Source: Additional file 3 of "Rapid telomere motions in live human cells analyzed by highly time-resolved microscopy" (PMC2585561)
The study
The authors film individual telomeres in live human cancer cells with a fast 3-D microscope (OMX), track them, and ask how their motion relates to telomere length, capping, energy supply and position in the nucleus.

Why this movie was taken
It is part of the basic description of telomeres in unperturbed cells. The cells are UMUC3, a telomerase-positive human bladder carcinoma line, expressing a GFP-tagged telomere-binding protein (TRF1 or TRF2; the caption does not say which), shown in grey. Fluorescent spots in the nuclei mark telomeres. The caption says three nuclei are shown, with differing expression levels; weaker-expressing cells were later chosen as clonal lines to disturb telomeres as little as possible. Single panel, no drug treatment mentioned. In the study, a stack of 17 planes 0.5 µm apart was taken every second for 200 s; this file has 120 frames, played at 10 frames per second, and the real time per movie frame is not stated. Whether frames are projections or single planes is not stated. No clock or scale bar.

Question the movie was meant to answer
How do individual telomeres behave over time within a single live nucleus, and how do they compare with one another?

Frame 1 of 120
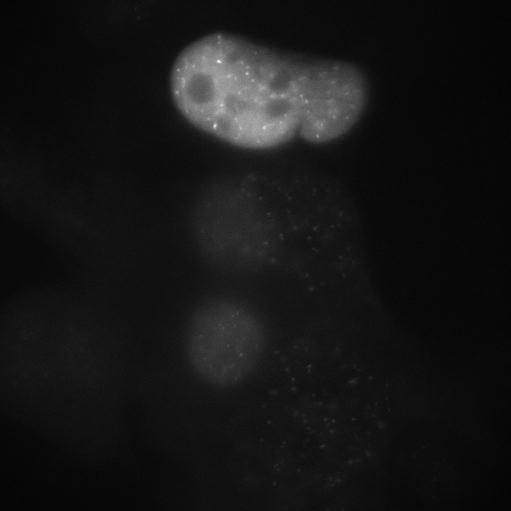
Each human chromosome ends in TTAGGG repeats coated by shelterin, whose TRF1 and TRF2 subunits bind the duplex repeats as dimers. The GFP-tagged protein therefore marks telomeres, and a brighter spot probably means more bound protein, hence a longer array, a cluster of ends or simply better focus. Each telomere is tethered to its chromosome, so it normally jiggles within a small territory of crowded chromatin; some ends may roam farther. The movie asks how much such motion differs between telomeres sharing one nucleus.

These cells look to be in interphase: telomeres lie scattered through the nuclei, with no condensed or aligned chromosomes. The strongest expresser has a large nucleus with a deep cleft in its envelope. Its nucleoplasm glows between the telomeres, probably because tagged protein exceeds the available telomeric sites, while the rounded dark areas are most likely nucleoli, which largely exclude it. Its telomeres vary in brightness, two standing out. A smaller round nucleus carries a modest free pool, and the weakest expressers show discrete telomeres over almost no haze, suggesting most of their tagged protein is bound. Those cells should be the least perturbed by the label. Mobility cannot be judged from a single frame.

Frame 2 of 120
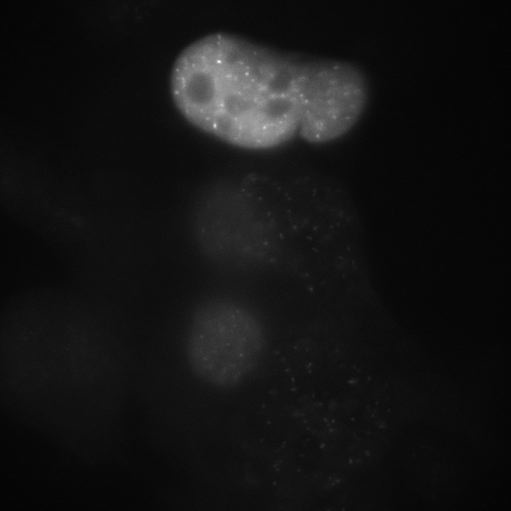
The telomeres hold their places over this single step, as expected for chromosome ends embedded in chromatin rather than particles free to diffuse through the nucleoplasm. In the strongest expresser, the two brightest telomeres and the row running between two neighbouring nucleoli keep the same arrangement. The scattered telomeres of the weakest expressers also form a recognisable pattern from one frame to the next. The envelope cleft and nucleoli stay put, so the nucleus itself has not visibly drifted or turned, which would have carried all its telomeres together.

A few telomeres sharpen or fade slightly, while the two brightest keep their outlines. The haze dims by a few per cent in every nucleus at once, which points to photobleaching or illumination rather than tagged protein leaving the telomeres. One interval cannot yet separate mobile from constrained telomeres.

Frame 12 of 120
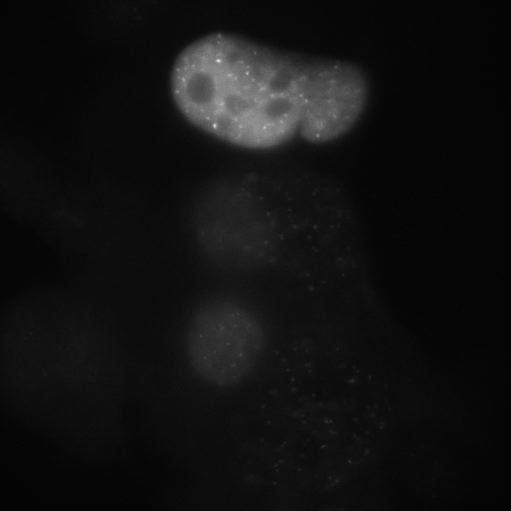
Telomeres in the same nucleus now differ in how far they move, although all stay in their own neighbourhoods. In the lower weak expresser, two bright neighbours near the centre draw together by about a third of their spacing, and a well-isolated end beside them slides away from them by more than half its own image width. Ends of similar brightness toward the nuclear margin keep their spacing, so the nucleus as a whole is not carrying the movers. Local differences in chromatin tethering or crowding probably set this range; thermal and ATP-dependent fluctuations could both drive it, and the frames cannot separate those forces.

In the strongest expresser, the two brightest telomeres and those bordering the nucleoli keep their arrangement, while the steady nucleoli and envelope cleft argue against whole-nucleus drift or rotation. Some faint telomeres weaken or emerge, probably through movement in depth or noise. The haze dims in all nuclei, more likely by photobleaching than by loss of the tagged protein.

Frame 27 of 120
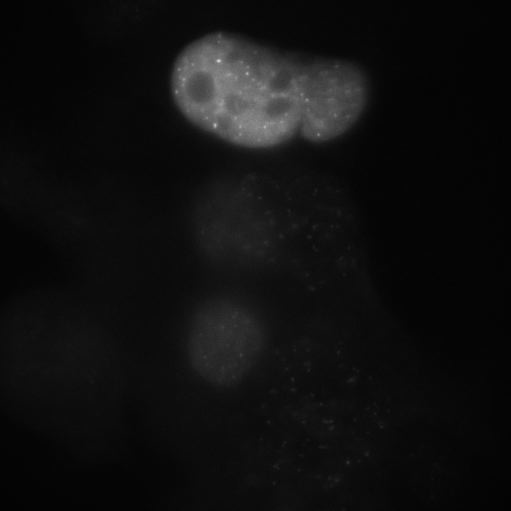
The telomeres remain confined over these fifteen frames, but they jiggle more in the lower weak expresser than in the strongest one. In the strongest expresser, the two brightest telomeres and most ends near the nucleoli hold their places relative to one another. In the lower weak expresser, the isolated end beside the central group stays displaced from its starting point, and the lower member of that group moves toward its two neighbours, while bright ends toward the margin keep their spacing. Such unequal motion between close neighbours is local chromatin movement, not nuclear drift. Faint spots are also harder to place, and single nuclei cannot show that high expression restrains telomeres.

No telomere visibly crosses a nucleus, and no pair clearly fuses or separates. The strongest expresser's smaller lobe creeps very slightly toward the side away from the weak expressers, a little farther than the larger lobe, with no clear change in the cleft's width. The round nucleus shows its telomeres less distinctly, more plausibly from bleaching or focus than from shelterin loss.

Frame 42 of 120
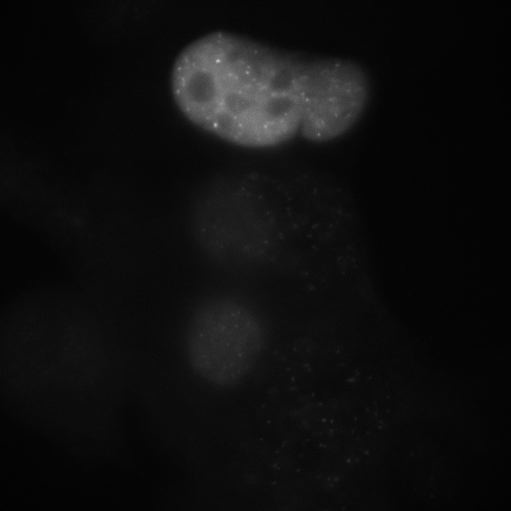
The telomeres still occupy the same small territories, and their wandering has not visibly grown with the longer observation. Free diffusion would keep scattering them, whereas ends tethered to chromosomes in dense chromatin should reach a limit, as seems to happen here. In the strongest expresser, the two brightest telomeres and those beside the nucleoli keep nearly the same arrangement. Some fainter ends become clearer and neighbours in the middle of the nucleus change relative brightness, probably from small movements in depth.

The lower weak expresser shows that its local motions are reversible: the two central telomeres that had drawn together now lie well apart again as two compact spots, and the lower member of their group moves back away from them. Their earlier closeness was therefore a passing encounter within overlapping territories, or an overlap in projection, rather than a stable association. Margin ends of similar brightness still keep their spacing, so unequal mobility within one nucleus persists. The haze fades further, consistent with bleaching.

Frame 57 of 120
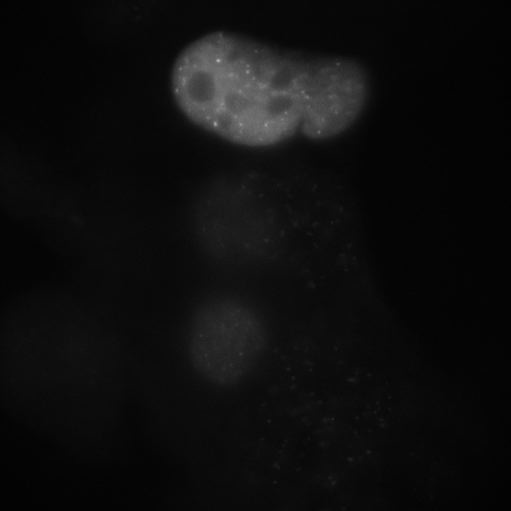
Whole nuclei now begin to move faster and carry their telomeres with them. From about frame 47, the strongest expresser's smaller lobe and the upper weak expresser both speed up several-fold, in the same direction: the upper weak expresser toward the strongest one, the lobe toward the opposite side of its nucleus. The free edge of the cytoplasm beside the upper weak expresser moves with them. The strongest expresser's larger lobe and the round nucleus shift much less, and the faint cells on the far side of the field stay put, so stage drift cannot explain this. Cell movement or cytoskeletal pull on the nuclei is probable, but no label reports it. In the smaller lobe, the telomere near the rim beside the cleft moves inward together with the envelope.

The lower weak expresser takes a small step near frame 51. Its central pair stays resolved, and the isolated end beside it reaches its farthest excursion so far, about one image width, while margin ends hold their spacing. Telomere mobility must therefore be judged after nuclear motion is subtracted.

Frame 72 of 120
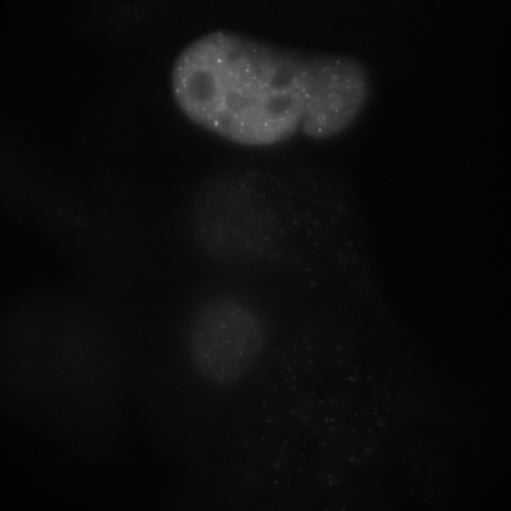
The nuclei keep creeping by unequal amounts, and most telomeres ride with them. The strongest expresser's smaller lobe and the upper weak expresser move about twice as far as the larger lobe, the round nucleus and the lower weak expresser, all in the same direction as before, while the faint cells on the far side of the field do not follow. This favours movement and deformation of the cells themselves over stage drift; cytoskeletal forces on the envelope are a guess at the cause.

In the strongest expresser's larger lobe, the brightest telomeres and nucleoli shift together and largely keep their arrangement. The telomere beside the cleft again moves with its lobe, whose outer rim shifts almost as far, so it was mainly carried rather than moving independently.

In the lower weak expresser, the isolated end beside the central group turns back toward it, as a tethered end should after an excursion. Telomeres in the round nucleus lose more contrast, consistent with bleaching or focus.

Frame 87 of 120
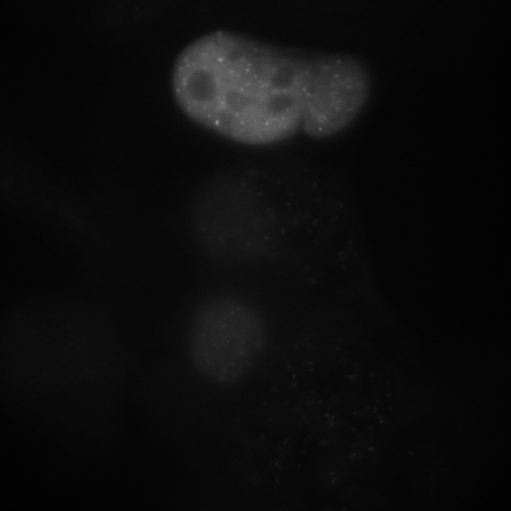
The telomeres remain confined, and much of this interval's displacement is shared within each nucleus, so it says more about what carries the chromosome ends than about their own mobility. In the strongest expresser, the two brightest telomeres, those along the lower margin and the nearby nucleoli all shift very slightly the same way, nearly keeping their spacing. Both weak expressers and the round nucleus also shift in that direction, and the lower weak expresser now moves at least as far as the others. The faint cells on the far side of the field stay in place, so a drifting stage would not explain it; a group of neighbouring cells creeping or being pulled together is more likely.

Beyond that common motion, telomeres near the centre of the lower weak expresser move on their own. The lower member of the central group approaches the pair above it by about half its image width, and the isolated end beside them has returned close to its starting place. No telomere visibly escapes its neighbourhood, and closeness alone does not establish that ends joined.

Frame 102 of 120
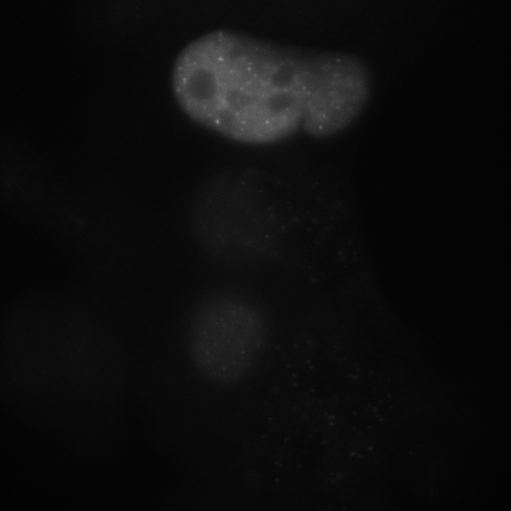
The telomeres again move mostly with their nuclei. The brightest telomeres and nucleoli of the strongest expresser, the matchable ends in both weak expressers and the round nucleus shift in one direction, the smaller lobe and the upper weak expresser still somewhat farther than the rest. The faint cells on the far side of the field do not take part, so this is creep of adjoining cells rather than drift of the whole sample. The telomere beside the cleft moves essentially with its lobe.

The motion left after that is local and unequal. In the lower weak expresser, the isolated end lies at the innermost part of its range, whereas bright ends toward the margin barely move relative to the nucleus. The central group looks like two closely spaced spots with another just below, because one former member has faded, most plausibly by moving in depth. One peripheral cluster also fades and blurs, more plausibly from depth or bleaching than from shelterin loss. No telomere leaves its neighbourhood.

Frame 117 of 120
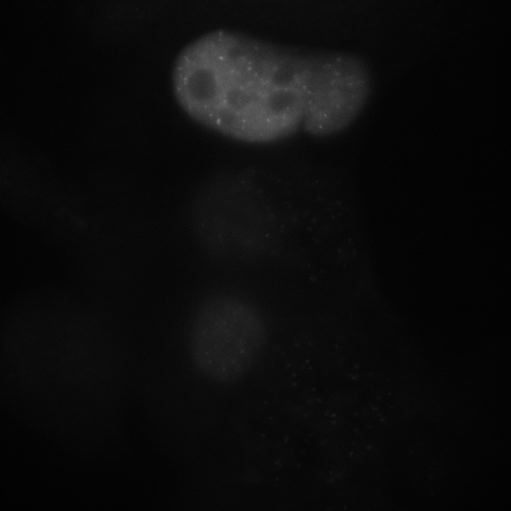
The telomeres end the sequence in their own neighbourhoods, as expected for chromosome ends held by their own chromosomes and the surrounding chromatin. The brightest pair, the ends along the lower margin and the nucleoli of the strongest expresser keep their arrangement. Matchable ends in the weak expressers and the round nucleus shift by a similarly tiny amount, while the cells on the far side of the field stay still, so slow creep of these adjoining cells continues.

The upper of the two brightest telomeres dims a little more, the lower looks slightly more elongated, within the range it showed from the start, and a fainter end near the one beside the cleft becomes clearer. Two of the fainter nucleoli also gain definition, so a slight change in focal depth is more likely than shelterin exchange or telomeres separating. In the lower weak expresser, the isolated end beside the central group moves outward again, while margin ends hold their spacing.

The movie therefore supports confinement shared by bright and dim telomeres, with clearly unequal mobility among ends in one nucleus. Ranking them fully still needs motion-corrected 3-D tracking.

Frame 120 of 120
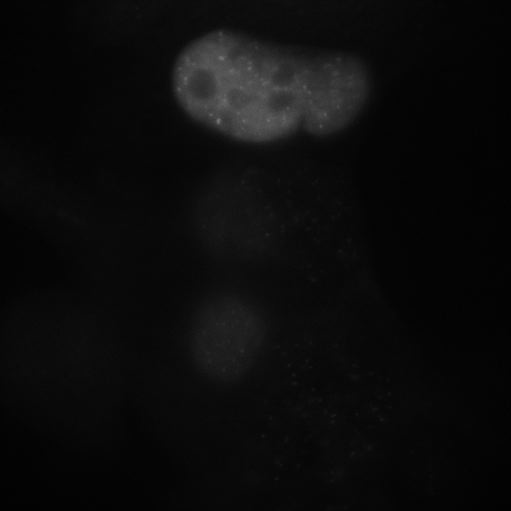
The telomeres did not visibly change place over these last three steps, which tells us that their confinement holds to the end of the movie. In the strongest expresser, the brightest pair, the ends along the lower margin and those between the nucleoli keep their spacing. The most traceable end in the upper weak expresser also stays put, as do the main groups in the lower one.

The upper of the brightest pair remains dim and does not recover. Its faster fading than its partner probably reflects movement out of focus added to bleaching, and is no evidence of shelterin loss. Many ends in the weak expressers blur or fade while holding their pattern, as small movements in depth or low signal would cause.

Each telomere probably keeps fluctuating with its local chromatin, too little to resolve by eye over so short an interval. No telomere roams across its nucleus. The range of mobility seen earlier among ends in the lower weak expresser is not tested by these last frames.

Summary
Telomeres are chromosome ends coated by shelterin, whose TRF1 or TRF2 carries the GFP here. Each end is tethered to its chromosome and crowded by chromatin, so thermal and ATP-driven fluctuations should move it within a small territory. The cells stay in interphase throughout. Real time per frame is unknown, so I give frame numbers.

Throughout, telomeres keep recognisable neighbourhoods, but some move much more than others. In the lower weak expresser, central ends approach and separate again (frames 1 to 42) while marginal ends hold still. Nuclei creep slightly at first; from about frame 47 the strongest expresser's smaller lobe and the upper weak expresser speed up, and by the end have moved about twice as far as the larger lobe, the round nucleus or the lower weak expresser. Cells on the far side of the field stay almost still, so this is not simply stage drift. By frame 120, no telomere has crossed its nucleus. The nucleoplasmic haze has fallen by roughly two fifths in the strongest expresser, probably through bleaching. No fusion, separation or shelterin loss is established.

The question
The movie answers it in part. Individual telomeres stay confined: after nuclear motion is subtracted, their spread in the lower weak expresser levels off instead of growing steadily. Constrained, subdiffusive telomere motion is also known from other cultured cells (PMC4560783). Bright and dim ends share this confinement.

Telomeres within one nucleus are clearly unequal. In the lower weak expresser, one isolated end beside the central group travels about one image width out, returns by frame 102 and moves out again, while equally bright ends near the margin move only a fraction of that. Brightness does not predict mobility in this nucleus. Ends in the strongest expresser move less, about 0.6 times as far over 15 frames, but one nucleus per expression level cannot show why. The end beside the cleft moves farther than the brightest pair because its lobe carries it. Faint ends flicker, depth is unresolved, and time and scale are missing, so a full ranking needs motion-corrected 3-D tracks.

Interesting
1. Neighbouring telomeres of similar brightness differ several-fold in range. Tethering to the lamina or nucleolus, local compaction, or telomere length could set this. I am confident of the difference, unsure of the cause. Two-colour tracking with lamin and subtelomeric markers, telomere FISH in the same cells, and ATP depletion would separate these.

2. Adjoining nuclei move unequally. In the strongest expresser, displacement grows from very little at the end far from the cleft to about 5% of nuclear length in the smaller lobe, so the nucleus shears or bends; the upper weak expresser also turns by one to two degrees. Cell crawling or cytoskeletal pull is a guess. Fixed beads, a lamin marker and actomyosin or microtubule inhibitors would test it.

3. The strongest expresser has abundant nucleoplasmic label and a deeply cleft nucleus. The haze probably reflects excess tagged protein; whether overexpression relates to nuclear shape or to its lower telomere mobility is speculative, since this is one cell and bladder carcinoma nuclei are often irregular. Inducible expression, scoring shape and mobility against GFP level across many cells, with FRAP of the free and bound pools, would test these ideas.

